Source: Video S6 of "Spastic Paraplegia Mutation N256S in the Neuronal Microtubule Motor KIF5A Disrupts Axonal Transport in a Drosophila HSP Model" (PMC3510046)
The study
The authors express Drosophila kinesin heavy chain (Khc, the motor subunit of kinesin-1) carrying the change N262S, which matches the human KIF5A mutation N256S, in motoneurons of flies that also have normal Khc, and compare these with controls.

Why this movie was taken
It is one of four matching movies of mitochondria in segmental nerves of living, anaesthetised larvae (control, extra normal Khc, Khc N262S, and both together). This one is Khc N262S, driven by the motoneuron driver D42-Gal4 at 29°C. Mitochondria in motoneurons carry mito-GFP; the blue to violet display is probably a false-colour intensity scale, but this is not stated. In this method a 20 µm stretch of nerve is bleached first, so that mitochondria entering it are easier to see. Single panel. Confocal stacks of 10 planes were taken at 100 stacks per 426 s (about 4.3 s each); whether each movie frame is one stack is not stated. Playback is 15 fps. No clock or scale bar is visible; which end faces the cell body is not marked.

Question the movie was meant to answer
How many mitochondria pass along the nerve in each direction, and how fast, when mutant Khc is expressed?

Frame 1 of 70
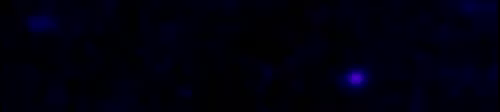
The axons here belong to larval motoneurons, bundled in a segmental nerve that links cell bodies in the ventral nerve cord to body-wall muscles. Such axons depend on long-range transport for mitochondria, which supply ATP and buffer calcium at distant synapses. From other work, axonal microtubules point their plus ends toward the synapse. Kinesin-1, coupled to mitochondria through Milton and Miro, drives outward transport, and dynein drives the return. The two directions are often interdependent, so a kinesin defect can reduce both.

Khc works as a dimer, so N262S subunits could pair with normal ones and spoil shared motors, or mutant dimers could occupy tracks or cargo. The N262S change lies in the motor domain, where it probably disturbs ATP- or microtubule-dependent stepping. The experiment asks whether mitochondrial traffic in each direction, and its speed, suffers despite normal Khc being present.

At the start, one compact mitochondrion, or a tight cluster, stands out by mito-GFP, with a much fainter one far along the nerve and only weak haze elsewhere. The dark stretch probably still contains mitochondria whose GFP was bleached, so it does not show that the axons are empty. Whether the bright one entered after bleaching, and whether it is moving, cannot be judged yet.

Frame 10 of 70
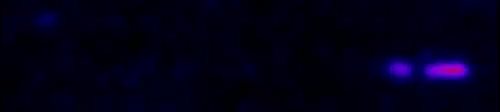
Motors are still hauling mitochondria in both directions, so mutant Khc has not shut down traffic in this nerve. The mitochondrion seen at the start does move: it advances, hesitates, then advances again. Meanwhile another enters from the end it is heading toward and travels steadily the opposite way, and a longer, brighter one follows. Fresh arrivals stand out because their mito-GFP escaped bleaching; the brightest may be a larger mitochondrion or a cluster.

The opposing mitochondria meet and their signals blend. By frame 10 the small one has probably passed the first arrival and now overlaps the second, though fusion or a reversal cannot be excluded. They may share an axon or run in tightly packed neighbours.

Opposite movement suggests kinesin-1 and dynein are both active, but with the cell-body end unmarked, neither direction can be assigned. The hesitation could reflect motor detachment or competition, and is not specific to N262S. The faint distant mitochondrion stays nearly put, probably docked.

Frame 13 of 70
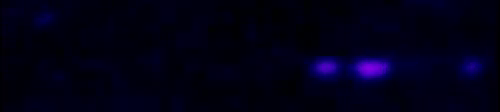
The crossing now resolves, and the motors have carried the opposing mitochondria past each other. Their signals were most compact and intense at frame 11. By frame 12 the larger mitochondrion is dimmer, and a small faint one sits behind it, at the end of the nerve from which the two arrivals came. This is probably the original small mitochondrion, which favours passing with summed mito-GFP over lasting fusion or a reversal, though a fresh entrant cannot be ruled out. It barely advances by frame 13, so it may have paused again.

The two arrivals keep running the same way without a visible stop, and the larger covers more ground in each successive frame, closing slightly on the leader. Size therefore does not obviously limit its motors here. Their similar pace suggests the same motor type, probably in one axon or close neighbours. Whether that motor is kinesin-1 or dynein remains unknown, so sustained runs here do not show that N262S spares kinesin-driven transport. The faint distant mitochondrion remains docked.

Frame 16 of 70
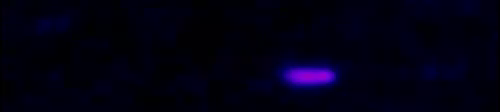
The two arrivals have become a convoy: the larger mitochondrion catches the leader as the leader slows, and they then travel as one elongated unit. By frame 14 the gap between their mito-GFP signals has gone, and the unit keeps much the same length through frame 16. The rear mitochondrion does not overtake, which favours contact in one axon over chance overlap in neighbours. They could be queued, tethered or fusing; continuous signal cannot separate these, because matrix mixing is not resolved.

The pair advances clearly to frame 15, then less to frame 16. A slow leader, an obstacle or fewer engaged motors could cause this. Mutant Khc stalled on microtubules is one possible obstacle, but a single slowdown does not implicate it.

The small opposing mitochondrion resumes its run and has left the field by frame 15, strengthening the case that it was the original traveller, which passed the others without lasting fusion.

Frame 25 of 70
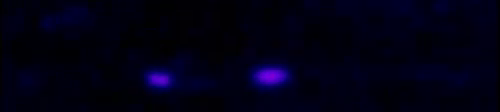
The convoy breaks up because its two mitochondria now move independently. The smaller leader pulls away by frame 17 and keeps its direction, while the larger one hardly moves until frame 20. It then resumes the same way, first slowly, and lags, so the gap widens to frame 25. The unit separates into a dim leader and a brighter, longer follower, much like the original pair. This argues against lasting fusion, leaving a queue, brief tether or transient fusion followed by fission.

The leader's escape shows that any block at its position was temporary. The follower's pause probably reflects its own motors: momentary detachment, opposing kinesin and dynein pulls, or anchoring. N262S subunits could promote such stalls, but normal axonal mitochondria pause too, and the motor driving this direction is still unidentified.

Both progress unevenly, so average speed here depends on pausing as well as stepping rate. No new bright mitochondrion is evident from either end in these frames.

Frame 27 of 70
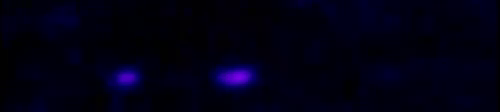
Motors now carry both mitochondria in an unbroken run, the larger follower no longer stalled. It covers nearly equal distances in the two steps from frame 25 to 27, while the leader takes a longer step and then a shorter one. The gap therefore opens slightly and closes again, so the follower has stopped losing ground. Its earlier lag came mainly from the pause and not from a lower running speed, which suggests that its motors re-engaged fully, or that whatever held it let go.

The leader's shorter second step could be a brief change in motor engagement, but one step is little more than position error. Both mitochondria keep their own size and mito-GFP brightness, which further weakens the idea of lasting fusion.

No clear traffic moves the opposite way. A very faint patch trailing the pair might be another mitochondrion following, but it is too close to background to count. The motor for this direction is still unassigned.

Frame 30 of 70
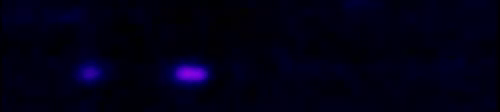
The motors keep both mitochondria moving the same way, but now the leader travels irregularly and the follower runs evenly, reversing their roles during the earlier stall. The follower covers similar distances in all three steps. The leader barely advances to frame 28, makes a long run to frame 29, then slows again. The gap fluctuates and ends slightly narrower, with the pair still separate.

Since the two probably share an axon or close neighbours, this points to control at each mitochondrion, such as how many motors are engaged or brief drag from an opposing motor or anchor. If one frame is one stack, each interval spans many motor steps, so the leader's slow phases probably include short pauses. N262S could cause these, but so could normal regulation.

The leader's mito-GFP dims while the follower's does not, perhaps from a change in depth. The faint trailing patch does not persist as a moving object, so it was probably background.

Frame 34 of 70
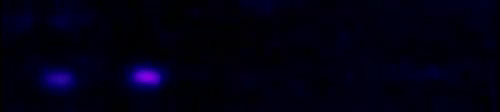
The motors now lose productive movement on both mitochondria, and the two stop while still well apart. The leader makes two good steps, then halts almost abruptly at frame 32 and holds its place through frame 34. The follower instead slows step by step until it barely advances at frame 34, so the gap narrows somewhat. Because they are not touching, this is not the earlier kind of queue.

Near-simultaneous stalls could be chance, or a shared local change such as raised calcium, which makes Miro halt mitochondria in other work. N262S motors obstructing tracks are also possible, but normal pausing fits equally well. The follower's gradual slowing suggests growing drag or declining motor engagement.

The leader's mito-GFP dims, then recovers while it is stopped, favouring a depth change over loss of mitochondrial signal. A very faint spot seems to run rapidly the opposite way from frame 32 to 34. It may be a small mitochondrion, but it is barely above background.

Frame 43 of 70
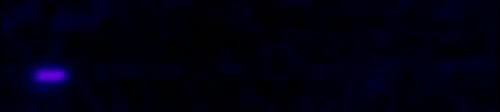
The motors release the two mitochondria from their stall at different times. The leader restarts first, already advancing at frame 35, and has left the field by frame 40. The follower stays essentially in place through frame 38, is moving again by frame 39, and then takes a long step, a shorter one and further progress to frame 43. The staggered restarts weaken the idea of one shared stop signal, such as a calcium rise, and favour control at each mitochondrion.

Both resume their original direction without a clear reversal, so the motor that drove them probably stayed attached or quickly re-engaged. If one frame is one stack, the follower lost about 17 s or more, which would lower its average speed even with normal running speed. N262S could lengthen such pauses, but this movie alone cannot show that.

The possible fast opposite-moving spot noted at frame 34 does not run on. A weak patch lingers near where it was last seen, so it may have stopped there, but that part of the nerve carries diffuse haze and background remains as likely. No new bright mitochondrion enters, leaving traffic sparse.

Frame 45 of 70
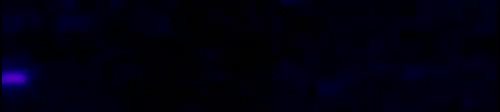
The motors carry the larger follower out of the observed stretch, still in its original direction but in uneven steps. It moves only a short way to frame 44, then roughly four times as far to frame 45, where its front reaches the edge of the field. A slow interval followed directly by a fast one suggests a brief pause or weak motor engagement, then a productive run. A steady low stepping rate would not give this pattern. The mitochondrion has therefore not lost its capacity for fast movement, although whether kinesin-1 or dynein drives it remains unknown.

Its length and mito-GFP signal are largely kept until the edge cuts it off, so it shows no sign of dividing. Behind it, a very faint patch shifts the same way over these three frames. This could be a dim or partly bleached mitochondrion, but similar patches earlier proved to be background. No bright mitochondrion has replaced those leaving, so detectable traffic is now sparse.

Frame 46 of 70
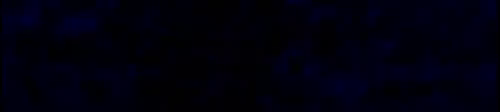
The motors have carried the larger follower out of the observed stretch. The part still visible at the edge in frame 45 is gone one frame later. It was already running outward there, so exit is far likelier than a loss of focus or mito-GFP. It must have covered at least that remaining length, so it probably did not stall again at the edge, though its speed can no longer be measured.

No mitochondrion now stands clear of background, leaving one clear passage in one direction and two in the other. That count is too small to show a directional bias or an effect of N262S without the control movie. The stretch is not necessarily empty, since bleached, docked mitochondria would be invisible. The very faint patch that seemed to follow shows no clear further advance, so it was probably background rather than slow cargo.

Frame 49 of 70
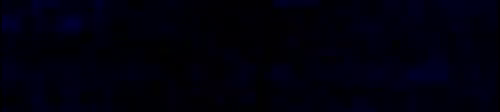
Transport is in a lull: no mitochondrion clearly enters or crosses the stretch in these three steps, about 13 s if one frame is one stack. A weak patch near one end of the stretch stays roughly in place while its mito-GFP flickers, so it could be a docked, partly bleached mitochondrion or just background. Another, toward the opposite end, shows in the last two frames without making a run.

The middle of the stretch stays the darkest. Mito-GFP is held inside the mitochondrial matrix, so bleached mitochondria there probably cannot regain signal by diffusion along the axon. Recovery would need unbleached mitochondria to arrive and stop, or to fuse with residents. The earlier travellers passed through and left no obvious lasting signal.

Fewer departures upstream could cause such a gap, perhaps because N262S impairs kinesin-1, but widely spaced traffic gives short gaps by chance too.

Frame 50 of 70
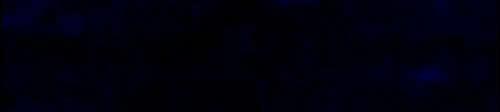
The lull continues: no mitochondrion clearly enters or runs through the stretch in this single step, about 4 s if one frame is one stack. The weak mito-GFP patches toward both ends keep their positions. One is now somewhat brighter and more compact, without any measurable shift along the nerve. That makes a real mitochondrion there a little more likely than background, either docked and partly bleached or newly arrived and paused. A brightness change in one frame could equally come from a small depth change or noise, so it does not show arrival, fusion or recovery of signal.

The middle of the stretch shows only flicker, with no sign of a mitochondrion moving into it. If the brighter patch is motor-bound cargo waiting to restart, the next frames should show it advancing; if it is docked, it should stay put. Neither outcome alone would implicate N262S.

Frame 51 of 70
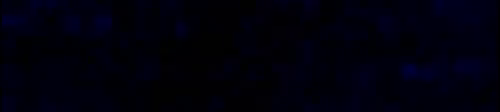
The lull in clear traffic continues, but the weak mitochondrion candidate near one end of the stretch may have begun to move. The brightest part of its mito-GFP signal now lies slightly closer to the middle of the bleached stretch, while a dimmer part remains where the patch was at frame 50. A motor may have pulled a paused mitochondrion a short way, or stretched it while its rear stayed anchored. Two neighbouring, partly bleached mitochondria changing in relative brightness would look the same, and a signal this close to background could also shift by noise.

The small displacement fits the advance expected of motor-bound cargo, but only continued movement inward would separate transport from flicker. The patches toward the opposite end show no clear run, and no mitochondrion stands out in the dark middle, so nothing here can yet be counted as a new passage.

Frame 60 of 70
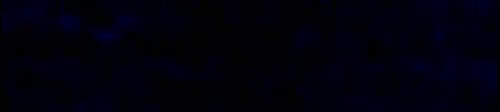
Clear traffic has now been absent for about 14 frames, roughly a minute if one frame is one stack. The inward movement suspected at frame 51 now looks wrong. That mitochondrion's brightest mito-GFP lies back toward its own end at frames 53 and 54, then fades into background by frame 55. A docked, partly bleached mitochondrion drifting through focus, or flicker, fits better than cargo pulled inward by a motor.

At the opposite end, a mitochondrion may be entering. A weak patch there seems to lie slightly further inward at frames 57, 59 and 60, and is brightest and most compact at the last. Motor-driven entry is possible, but patches in this region have flickered before, so only continued progress into the dark middle would count as a passage.

The middle still regains no lasting signal, so few unbleached mitochondria have stopped there. Reduced supply through N262S remains possible, but chance spacing of sparse traffic does too.

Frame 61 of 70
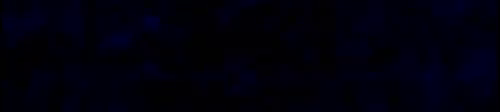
Motors may now be pulling a mitochondrion into the stretch, continuing the possible entry noted at frame 60. Its weak, compact mito-GFP signal lies further toward the dark middle, and a neighbouring patch just ahead has moved the same way by somewhat more. A fainter signal beside them stays nearly in place, so drift of the whole nerve is a poor explanation. The unequal steps would fit two dim or partly bleached mitochondria carried separately, probably by the same motor type, in one axon or close neighbours.

Both signals remain barely above background, however, and new patches brightening beside old ones would look the same. Another weak patch appears in the middle without a traceable path, showing how easily flicker mimics arrival. Continued advance of the pair would make this a passage; for now it is only a stronger candidate, and it says nothing specific about N262S.

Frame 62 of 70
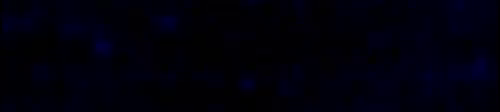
The two candidates noted at frame 61 no longer behave as a pair hauled by the same motor. The leading mitochondrion candidate shifts further toward the dark middle, keeping a compact mito-GFP signal, so motor-driven entry remains possible for it. The rear signal now lies back toward the end it seemed to come from, by a similar distance, and is more compact. That could be one mitochondrion reversing as kinesin and dynein compete, or two entering a crossing pattern in neighbouring axons. More simply, one dim patch faded while another brightened nearby, which weakens the earlier idea of two mitochondria carried inward together.

The weak signal in the middle sharpens with little shift along the nerve, so it may be a docked, partly bleached mitochondrion rather than an arrival. With all of these near background, none adds a secure passage, and a possible reversal here would not point specifically to N262S.

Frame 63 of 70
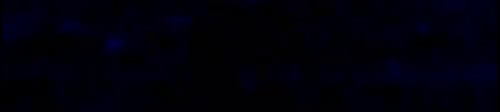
Motors may again be drawing the two weak mitochondrion candidates the same way, into the bleached stretch. The rear one shifts a short distance inward with its compact mito-GFP signal largely kept, and the leading signal, now dimmer and more diffuse, lies inward by a similar amount. The middle patch fades but hardly shifts along the nerve, so it still fits a docked, partly bleached mitochondrion, and its stability argues against drift of the whole nerve.

The rear candidate therefore does not continue the possible reversal noted at frame 62, and a crossing pattern now looks less likely. It could be motor-bound cargo jittering between kinesin and dynein pulls, or a second mitochondrion that entered behind the first. The patches at the opposite end appear or fade without a traceable path, so flicker of this size remains possible. One inward step is not yet a passage, and it says nothing specific about N262S.

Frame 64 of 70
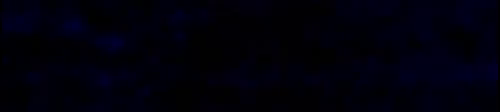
The leading mitochondrion candidate now looks like cargo whose run is dying out. Its weak mito-GFP signal follows one line along the nerve from frame 60, but its inward steps shrink with almost every frame, and the one to frame 64 is very small. The signal is dim and broken here, so the run remains only probable. If real, motors carried a small or partly bleached mitochondrion some way into the stretch before losing engagement or meeting more opposition.

The rear candidate does not continue its inward step of frame 63. It stays essentially in place, only slightly more drawn out along the nerve, and a weaker neighbour nearer the same end shows no inward run either. One still interval of about 4 s (if one frame is one stack) could be just a pause.

Another weak spot appears beside the rear candidate, in a different part of the nerve's width, so it could be a mitochondrion coming into focus in a neighbouring axon, or noise. The middle patch is no longer distinct, which weakens the idea of a docked mitochondrion there, and the compact spots toward the opposite end also fade. No full passage is added, and nothing here bears specifically on N262S.

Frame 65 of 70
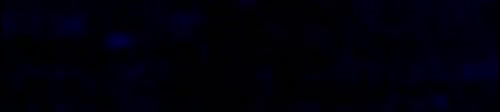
The rear mitochondrion candidate behaves like paused or slowly creeping cargo, because its motors give it at most a slight inward shift, within the flicker seen earlier. Its mito-GFP is brighter and more compact than at frame 64, which makes a real, partly bleached mitochondrion more likely than noise. A mitochondrion returning to better focus could explain the brightening without fusion or new arrival. Its weaker neighbour nearer the same end holds its place, so neither has been hauled far in this interval.

The leading candidate is a little clearer and has almost stopped, continuing the slowing seen since frame 61. A mitochondrion that ran in and then lost motor drive fits this better than unrelated flicker, though its signal is still close to background.

The spot that appeared beside the rear candidate at frame 64 has faded. A much fainter patch now lies further inward, but without a traceable path it is more likely flicker than a fast run, which weakens the idea of a mitochondrion in a neighbouring axon. A new spot near the opposite end has no history yet. The dark middle gains no lasting mitochondrion, so no passage is added.

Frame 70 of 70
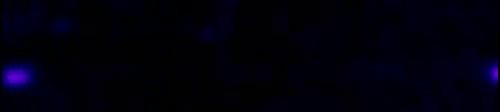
Motors end the lull in bright traffic by bringing fresh mitochondria to both ends at frame 66. The one at the end nearer the weak candidates runs fully into view by frame 67, its bright mito-GFP marking it as unbleached. It then stalls through frame 70, edging back only slightly, so it entered quickly but has not crossed. The opposite arrival shows a little more of itself at frame 68 but stays cut off by the edge, so its direction is unproven.

The rear candidate is now convincing as cargo: it creeps to frame 67, then takes progressively longer inward steps to frame 70 along one line, while its weaker neighbour hardly moves, which rules out nerve drift. It is probably a small or partly bleached mitochondrion whose motors engaged more fully or met less opposition. The leading candidate makes no further run and fades, so it cannot be followed to the end.

Some motors therefore still restart and run while N262S is expressed, but whether kinesin-1 drives these mitochondria is unknown. Stalls beside runs point to control at each mitochondrion; blaming the mutation requires comparison with control nerves.

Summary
Motoneuron axons use kinesin-1 for outward and dynein for inward transport of mitochondria; bleaching lets unbleached arrivals stand out by mito-GFP. Early on, one small mitochondrion travelled one way and left by frame 15, while two entered from the opposite end (frames 3 and 8) and passed it around frames 8-12. The two touched at frames 14-16 and separated by frame 17, the larger pausing until frame 20. Both stalled again, apart, from around frames 32-34, and restarted separately at frames 35 and 39. The leader had left by frame 40 and the larger follower by frame 46. Bright traffic was then absent for about 20 frames (roughly 85 s if one frame is one stack), although two faint mitochondria probably began moving inward near its end. From frame 66, bright mitochondria appeared at both ends; one entered and stalled, the other stayed cut off by the edge. One faint mitochondrion made lengthening inward steps to frame 70. The motors therefore still produced runs in both directions with mutant Khc present, but runs alternated with pauses, probably controlled at each mitochondrion.

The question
Partly answered. Two mitochondria crossed completely in one direction. In the other, one already inside left by frame 15, and a bright and one or two faint ones had not finished by frame 70. Movement was stop-and-go, with clear stalls at frames 17-20 (follower), 32-34 (leader) and 34-38 (follower). Each crossing took about 37-38 frames, roughly 2.7 minutes if one frame is one stack, but without a scale no speed follows. The companion control movie, of equal frame number, carries far denser traffic: well over ten mitochondria cross the middle, nearly all in one direction, with a few fast ones the other way. That fits fewer passages under N262S, but display, bleaching and nerve differ and each genotype is one movie, so it illustrates a difference without measuring it. Outward and inward cannot be assigned, since the cell-body end is unmarked. In cultured neurons the matching KIF5A change cut neurofilament movement in both directions without slowing it [PMC3000839].

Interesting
1. Contact without lasting fusion (frames 14-25). Two mitochondria travelled joined, then separated with much their original sizes and brightness. This could be queuing, a tether or transient fusion. I am fairly confident of the separation, not the mechanism. Photoconverting one mitochondrion's matrix would show mixing; reducing Marf would test fusion.

2. Separated mitochondria stalling nearly together, then restarting at different times (frames 32-39). This may reflect local calcium, obstructed microtubules or chance. The stalls are clear; a shared cause is speculative. Imaging axonal calcium with mito-GFP, calcium-insensitive Miro, and mapping whether stalls recur at the same sites in mutant and control would help.

3. Faint moving cargo (frames 59-70). One dim mitochondrion crept, then ran inward to frame 70 while its neighbour stayed nearly put; another probably ran inward from about frame 60, slowed and faded. Bright-only counts may therefore miss small or partly bleached mitochondria. I am fairly confident of the first, less so of the second. Photoactivatable mito-GFP with more sensitive detection, compared across genotypes, would test this.

